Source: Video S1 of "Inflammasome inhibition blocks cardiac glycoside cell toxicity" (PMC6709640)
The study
The authors treat human and mouse macrophages and cardiomyocytes with cardiac glycosides, plant-derived heart drugs such as digoxin that inhibit the Na,K-ATPase, and measure cell death, caspase activity and cytokine release.

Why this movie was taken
To look directly at heart muscle cells in culture. The cells are cardiomyocytes derived from human induced pluripotent stem (iPS) cells, plated on a thin Matrigel coating. It is greyscale transmitted-light imaging (the related still figure is labelled differential interference contrast), with no fluorescent marker. The first frame carries the printed label "Control cardiomyocytes"; the text says the video also covers cells given 100 nM digoxin, up to about 2 h. It therefore appears to be an edited sequence of clips shown one after another, and the last frame is very dark, possibly a fade. The order and exact times of later clips, playback speed, frame interval and scale are not given; the two frames seen have no clock or scale bar.

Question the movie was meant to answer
Does digoxin affect the contraction or appearance of cultured human cardiomyocytes, and if so, how and when?

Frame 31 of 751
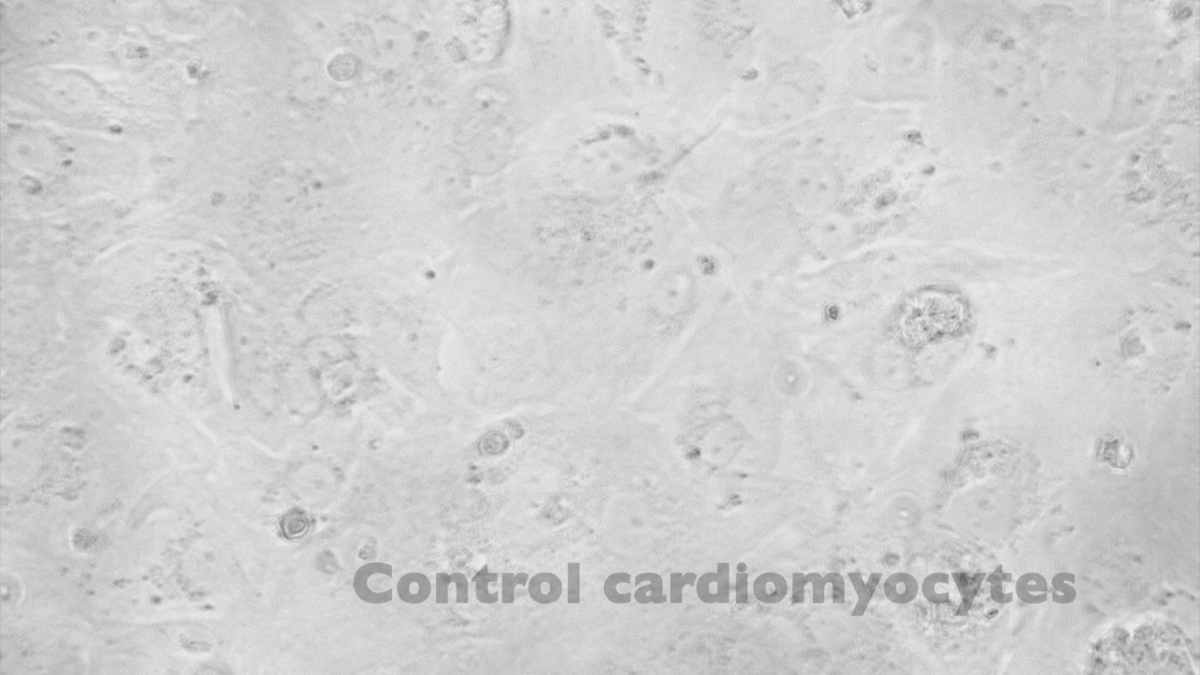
These human iPS-derived cardiomyocytes form a thin, spread, nearly continuous sheet on Matrigel, and here they are in their untreated, attached baseline state. Broad, flat cells have pale oval nuclei, some with visible nucleoli, surrounded by granular cytoplasm that probably holds mitochondria, vesicles and lipid. Thin ridges between them are probably cell edges or tension-bearing fibres. The few compact, coarse-grained round bodies are probably dying cells or remnants, common in such cultures even without drug.

In other work, iPS-derived cardiomyocytes beat spontaneously: depolarisation opens L-type calcium channels, the sarcoplasmic reticulum releases more calcium, and myofibrils shorten; gap junctions can synchronise neighbours. Relaxation requires calcium to be pumped back into the reticulum or expelled by the sodium–calcium exchanger, which runs on the sodium gradient maintained by the Na,K-ATPase.

Digoxin blocks that pump. Sodium should rise, calcium extrusion weaken, and contraction first strengthen; stronger inhibition also lowers cell potassium, depolarises the membrane and can cause irregular beating or arrest. The experiment asks which outcome 100 nM produces within about two hours. One still frame cannot show whether these cells are beating; rhythmic displacement of the granules and ridges in later frames would reveal it.

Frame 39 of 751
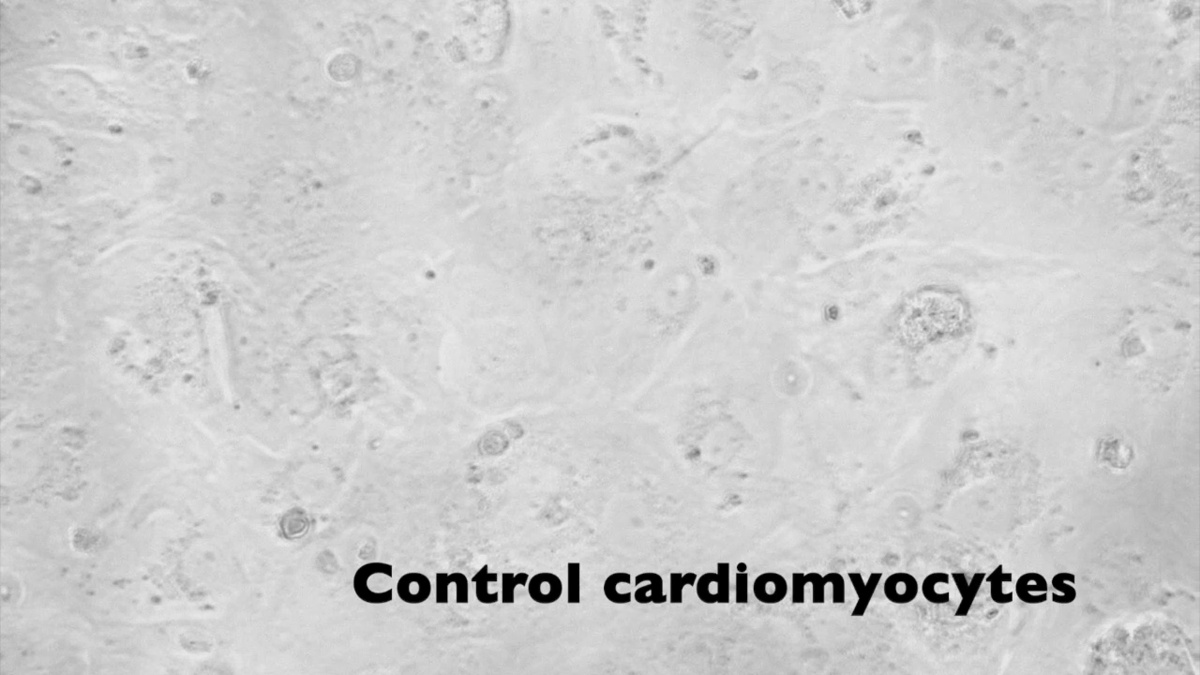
The untreated cardiomyocytes show no visible contraction over these eight frames. Granules, nuclei, cell-edge ridges and the coarse-grained round bodies all keep their positions, and only the printed label has darkened. Shortening myofibrils would pull the granular cytoplasm and ridges inward and then let them spring back, so no sheet-wide twitch is detectable here.

This does not show that the control cells are quiescent. In other work, iPS-derived cardiomyocytes often beat about once every one to two seconds, and at ordinary video speed eight frames would last only about a third of a second. The simplest guess is that the cells are resting between beats, with cytosolic calcium low and myosin mostly unable to engage actin. Non-beating cells, or a held still image beneath the fading title, would look the same. A longer stretch of control frames is needed before any digoxin effect on rhythm can be judged.

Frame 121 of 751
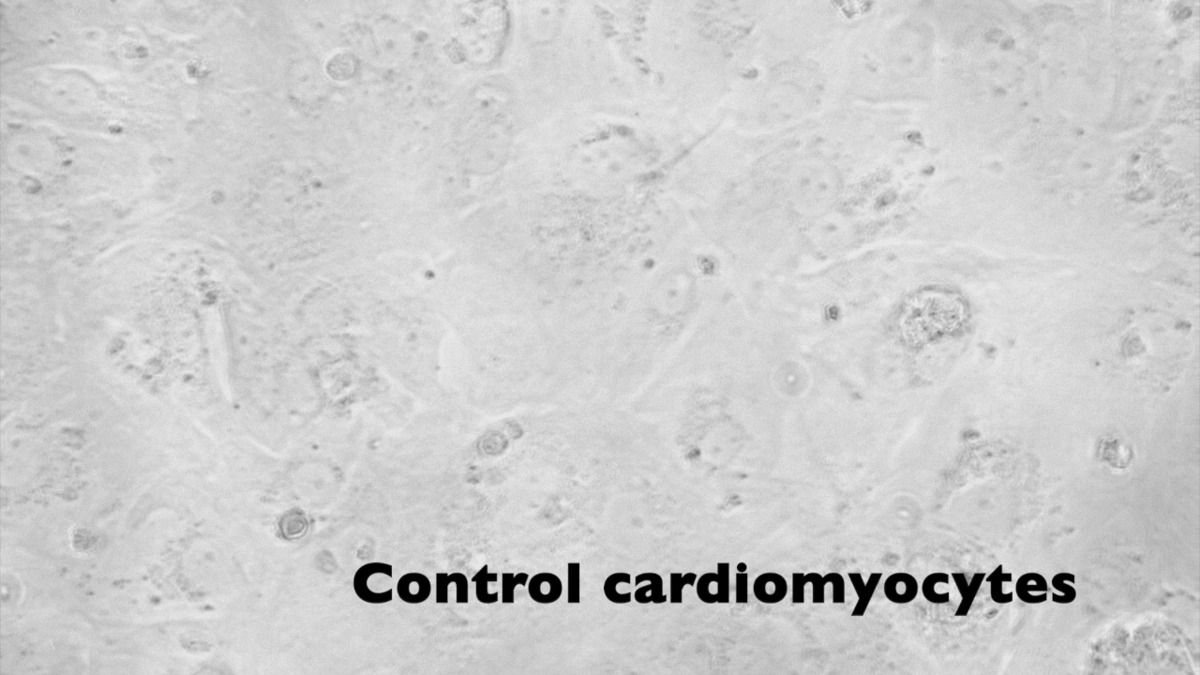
The control cardiomyocytes beat once here, as a coordinated sheet. They lie still until about frame 85, then nearly every region starts to move within about four frames around frame 87. Shortening peaks near frames 103–107, and the sheet springs back, with about a fifth of the displacement left at frame 121. The compact round bodies, fine granules and nuclei ride along by a small fraction of a nuclear width, some in opposite directions, while the long ridge hardly moves. Myofibrils are therefore pulling unevenly against firm Matrigel anchorage, which argues against stage drift.

The near-simultaneous onset fits an electrical signal passed quickly between neighbours; in other work, gap junctions carry it. The quick rise and slower release fit calcium arriving in a rush and then being pumped back into the reticulum or expelled by the sodium–calcium exchanger. If playback is at ordinary video speed, shortening and most of the relaxation take a little over a second. Nuclei and edges show no rounding, blebbing or detachment, so this is a working baseline for comparison with digoxin.

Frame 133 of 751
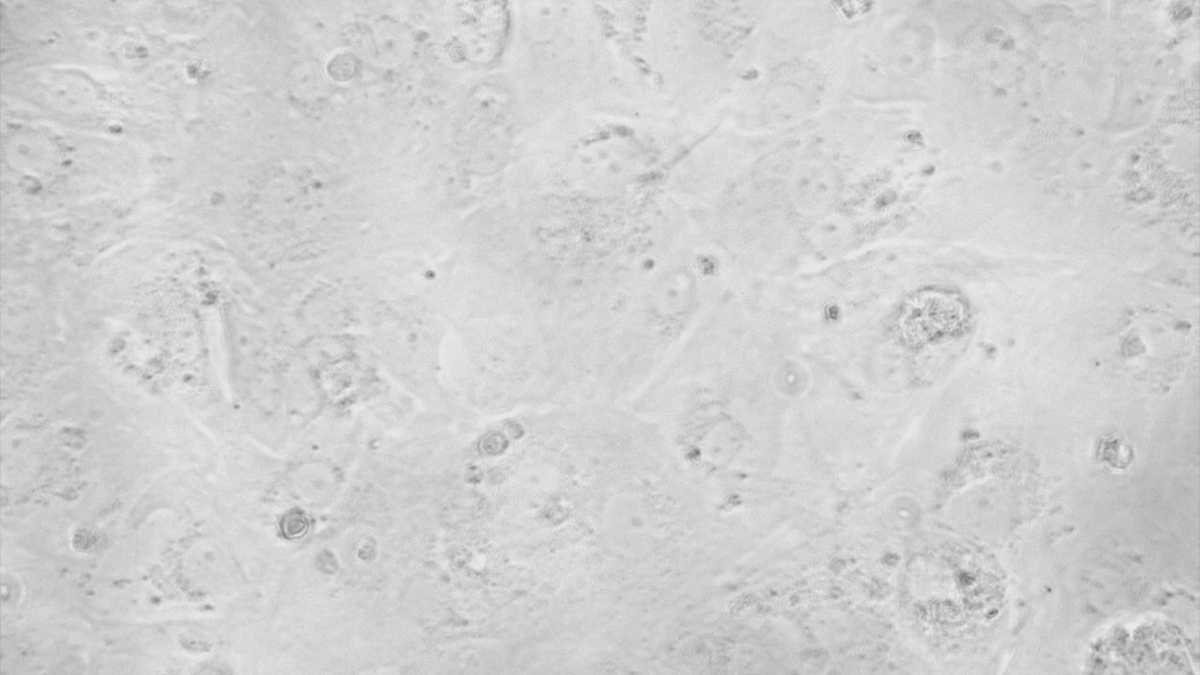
The control cardiomyocytes finish relaxing from their beat. Granules, nuclei and compact bodies creep back the last part of the way, so that by frame 133 less than a tenth of the contraction displacement remains and the sheet is almost at its resting layout. No new contraction starts. This slow tail fits the last cytosolic calcium being cleared while stretched neighbours and Matrigel pull the cells back to length. The return shows that the earlier shift was a reversible contraction rather than migration or drift.

The fading title uncovers a large, coarsely granular cell that was already there, so its appearance is not a response. Its dark granules crowd around a paler central area, and finer granular material stretches from it into the neighbouring sheet. The granules are probably vesicles, lysosomes or lipid near the nucleus; alternatively, this may be a stressed cell or one that has taken up debris. Without a marker, neither its health nor its cardiomyocyte identity can be settled. It does show that coarse granularity exists before digoxin and cannot by itself be read as drug toxicity later.

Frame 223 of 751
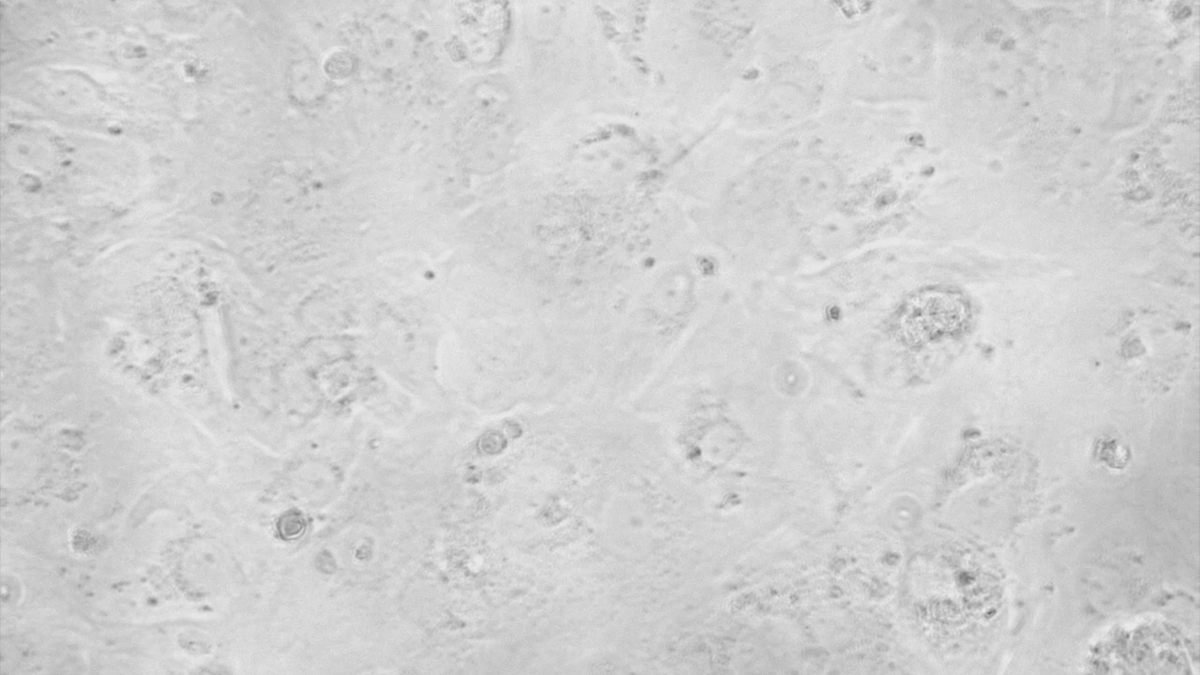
The control cardiomyocytes rest, then begin a second coordinated contraction at the end of this interval. The sheet holds still through about frame 215; from about frame 217 nearly all regions start moving within a few frames, and by frame 223 they are well into shortening. The granular cell beside the long ridge and the compact body below it shift, the round body near the upper edge moves with them, structures across the sheet move the other way and the ridge barely moves. The direction of pull at each place matches the first beat, so the same myofibrils are shortening against the same attachments.

The two onsets, near frames 87 and 217, are about 130 frames apart, or a little over four seconds if playback is at ordinary video speed. The control sheet thus beats slowly, with a long mechanically quiet pause in which calcium has presumably been cleared and myosin is mostly disengaged. Some nuclei sharpen or fade, perhaps because shortening cells thicken. No rounding, blebbing or detachment accompanies the beat.

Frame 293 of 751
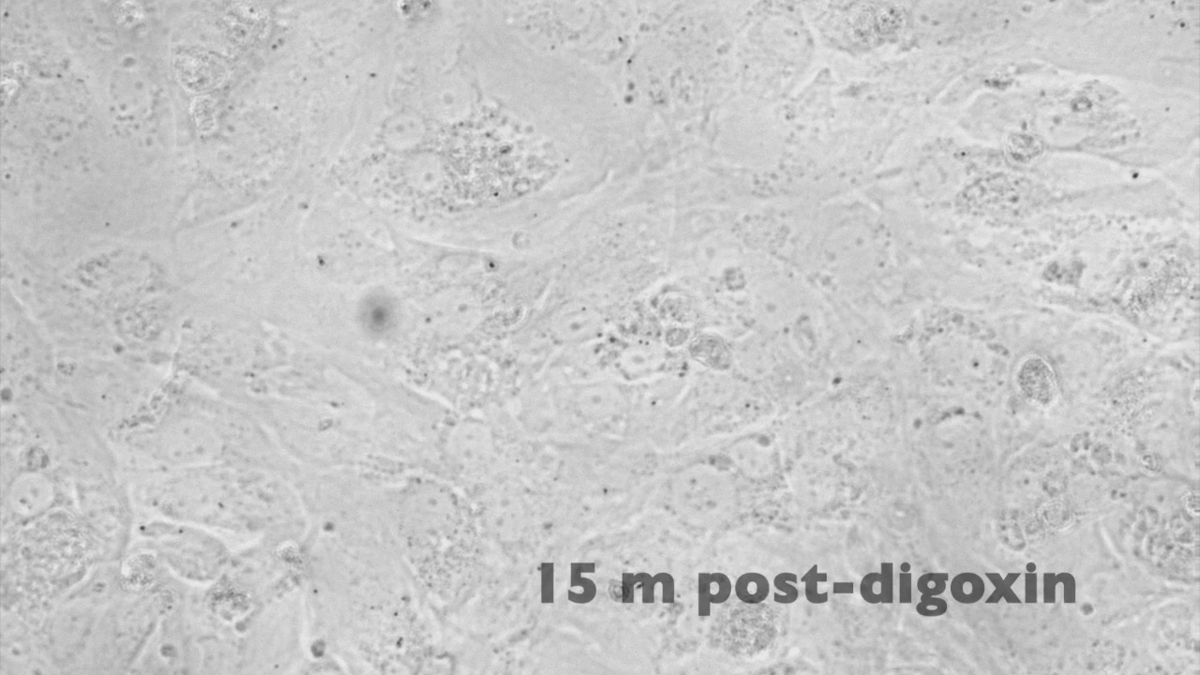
The control beat completes its shortening near frame 237 and is just starting to release when a dissolve, from about frame 241 to 271, replaces it. In the new field, labelled 15 minutes of digoxin, the cardiomyocytes are spread, attached and joined, but they move differently. Between frames 273 and 293 cells at one margin slide outward, a granular cell in the upper part creeps another way, and smooth areas between them hardly move. No single onset runs through the sheet; patches about a cell across pull separately.

This local, unsynchronised pulling fits cells escaping a shared rhythm. In other work digoxin binds the Na,K-ATPase within minutes, sodium rises and calcium extrusion slows; in adult heart, drugs that raise cell calcium can make the sarcoplasmic reticulum release it spontaneously between beats, with arrhythmic behaviour (PMC7357169). That is a likely cause, but no ion is imaged. Denser granules and sharper ridges cannot be read as a drug response, because this is another field at another focus. Cell shape shows no widespread rounding or blebbing.

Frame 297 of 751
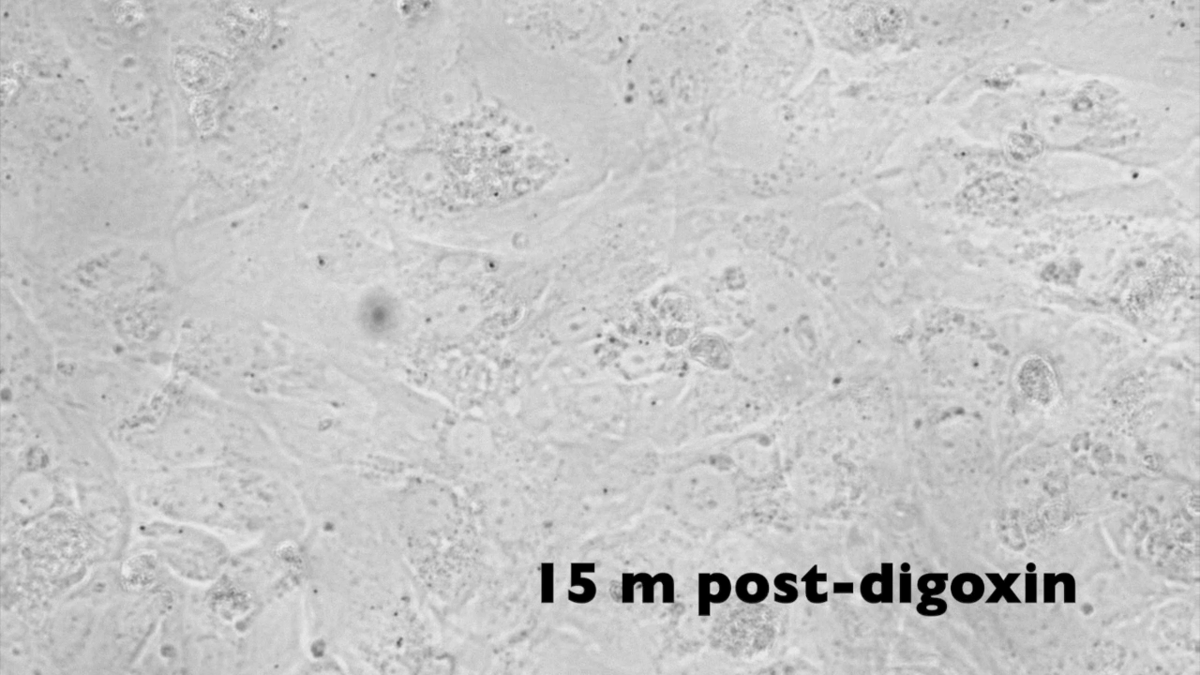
The cardiomyocytes at the labelled 15 minutes of digoxin keep pulling in separate patches, even over these four frames. Cells at one margin continue sliding outward and a granular group nearby swings the opposite way, while about two thirds of the sheet, including the compact oval body, essentially stays put. The resting control sheet shows no such movement over a comparable interval. Neighbouring groups moving against each other means that some myofibrils are shortening while others are relaxed or being stretched.

At ordinary video speed this is under a fifth of a second, so it catches part of a movement and says nothing about rate. A few nuclei become slightly more distinct, which local thickening or a small focus change could explain. Cell outlines are otherwise unchanged, with no rounding or detachment.

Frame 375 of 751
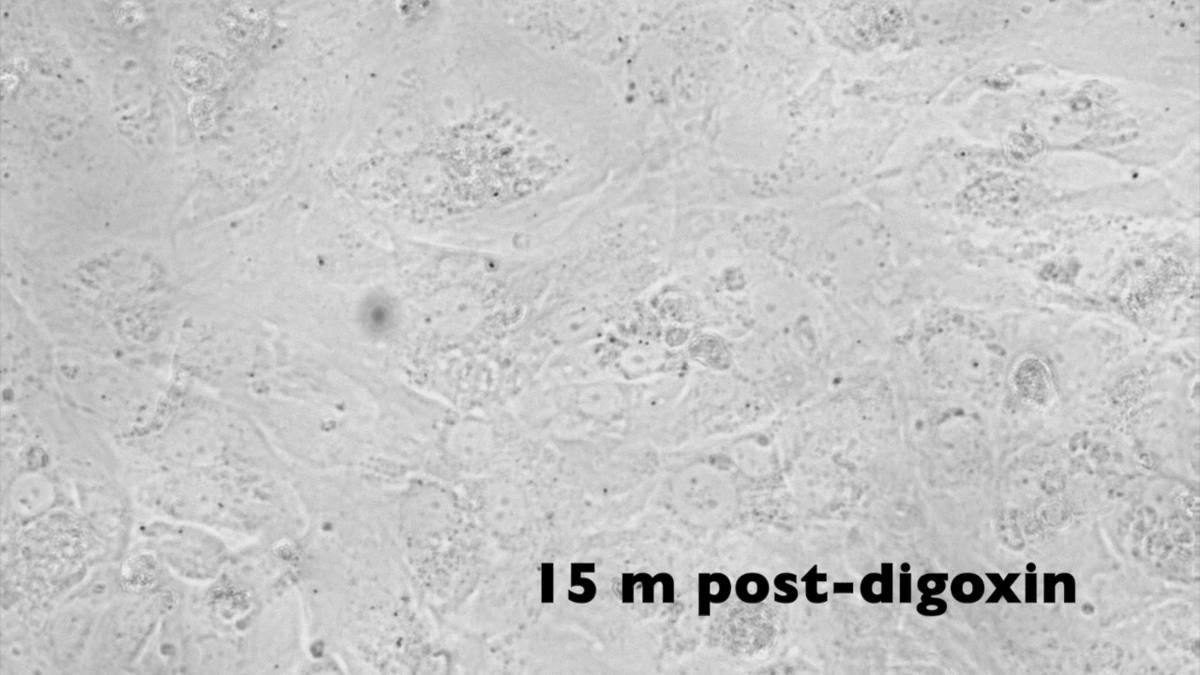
The cardiomyocytes at the labelled 15 minutes of digoxin contract repeatedly but out of step. Cells at one margin swing out and back, with extremes near frames 303 and 347; a granular group beside them turns near 305 and 343; cells at the opposite side turn near 317 and 349; and the compact oval body makes its own excursion near 335. The upper granular cell drifts once, slowly, between about 323 and 353. The sheet never falls wholly still, and no onset sweeps it.

These are reversible pulls of cell-sized patches, so they are not organelle drift or a change of focus. Where repeats can be timed, they come about 30–45 frames apart, roughly one to one and a half seconds at ordinary video speed. Neighbours that no longer fire together, or local calcium release driving each patch, would both produce this; digoxin-driven calcium loading is a plausible cause of the second. The movie shows lost coordination rather than a simple strengthening of one shared beat. There is no widespread rounding, blebbing or detachment.

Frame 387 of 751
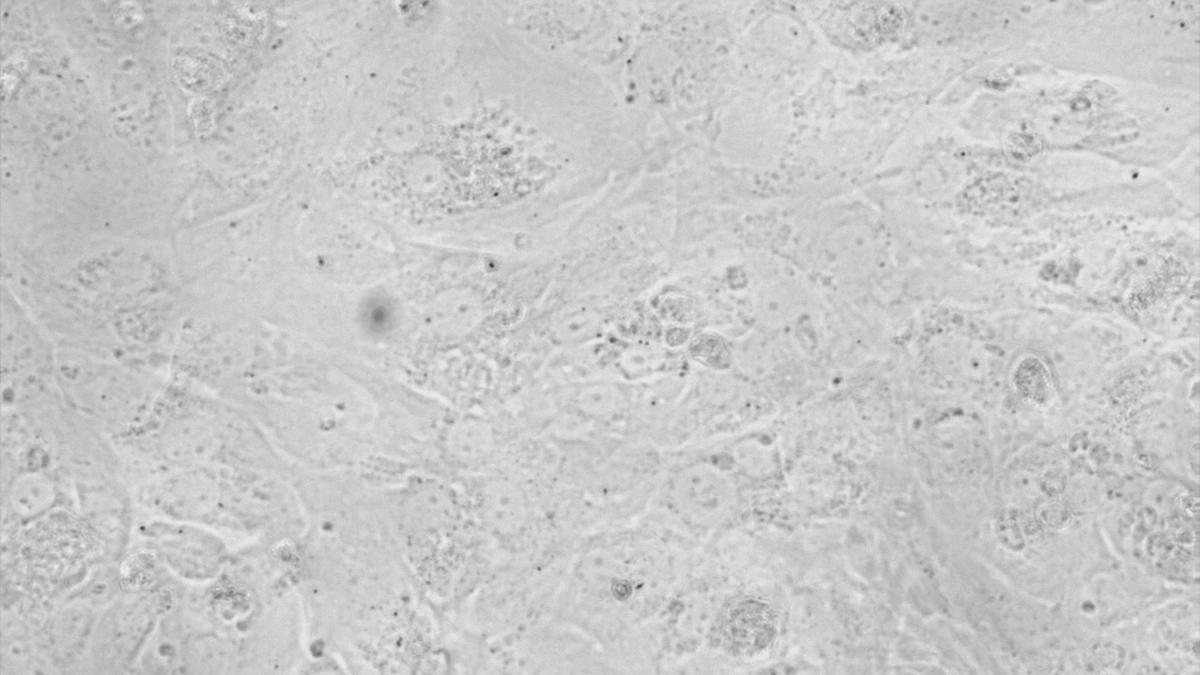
The cardiomyocytes at the labelled 15 minutes of digoxin go on contracting in an unsynchronised way. More than half of the textured patches shift measurably over these twelve frames, in various directions: cells at one margin finish an inward swing and turn outward again near frame 385, while cells on the opposite side drift steadily. Other patches are quiet at the same moment, so the sheet has no shared contraction or shared rest.

At ordinary video speed this is about half a second, too short to time a cycle. The fading label uncovers a rounded, coarsely granular cell or remnant and a small dark body that were already there, so neither is a new sign of toxicity. Any rise in sodium and calcium is not imaged, and no blebbing or detachment accompanies the movement.

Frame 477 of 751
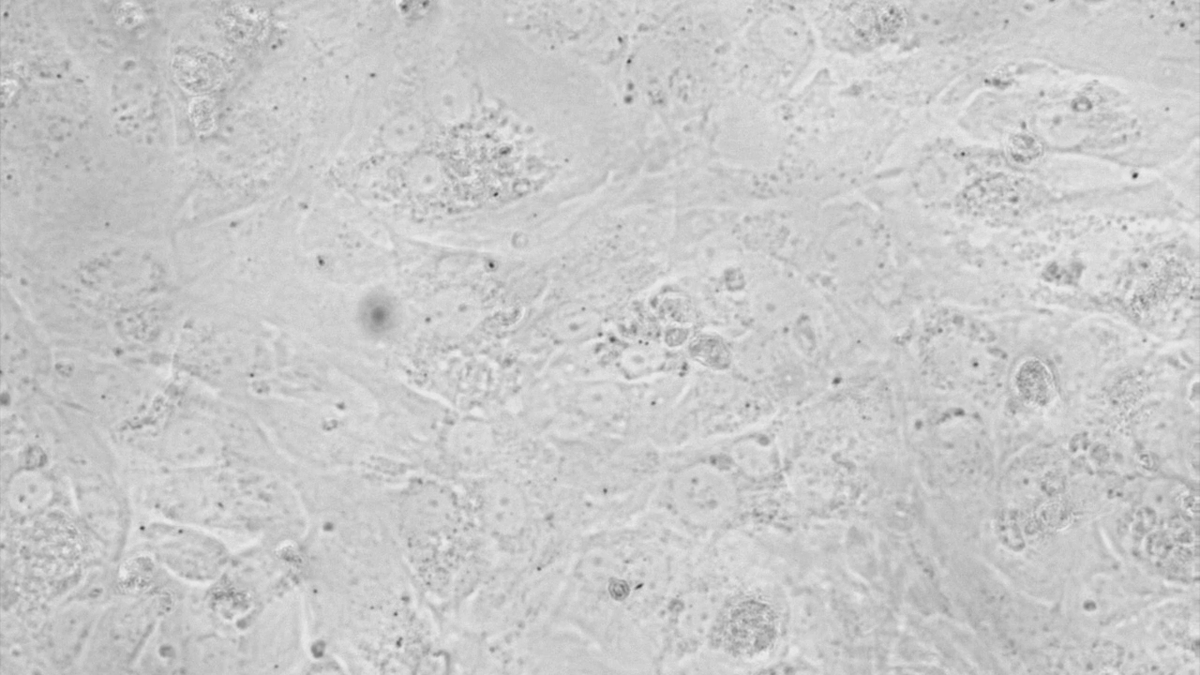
The cardiomyocytes at the labelled 15 minutes of digoxin keep up a restless, uncoordinated contraction throughout this interval. Cells at one margin swing outward, peaking near frames 401 and 457, and return between. The granular group next to them reaches an opposite extreme near 405 and swings back by about 429, cells across the field turn near 411 and 439, and the oval body makes smaller excursions near 421 and 467. Central granules scarcely move.

Each movement recoils, so these are true shortening and release cycles, typically about 45–55 frames long, or one and a half to two seconds at ordinary video speed. Movements match only within roughly a cell's width, as if small groups were firing on their own. Spontaneous calcium release in overloaded cells, or weakened electrical coupling, could cause this; the images cannot choose. The granular cells keep their outlines without blebbing or detachment, so the disturbance is in rhythm and coordination, not in gross structure.

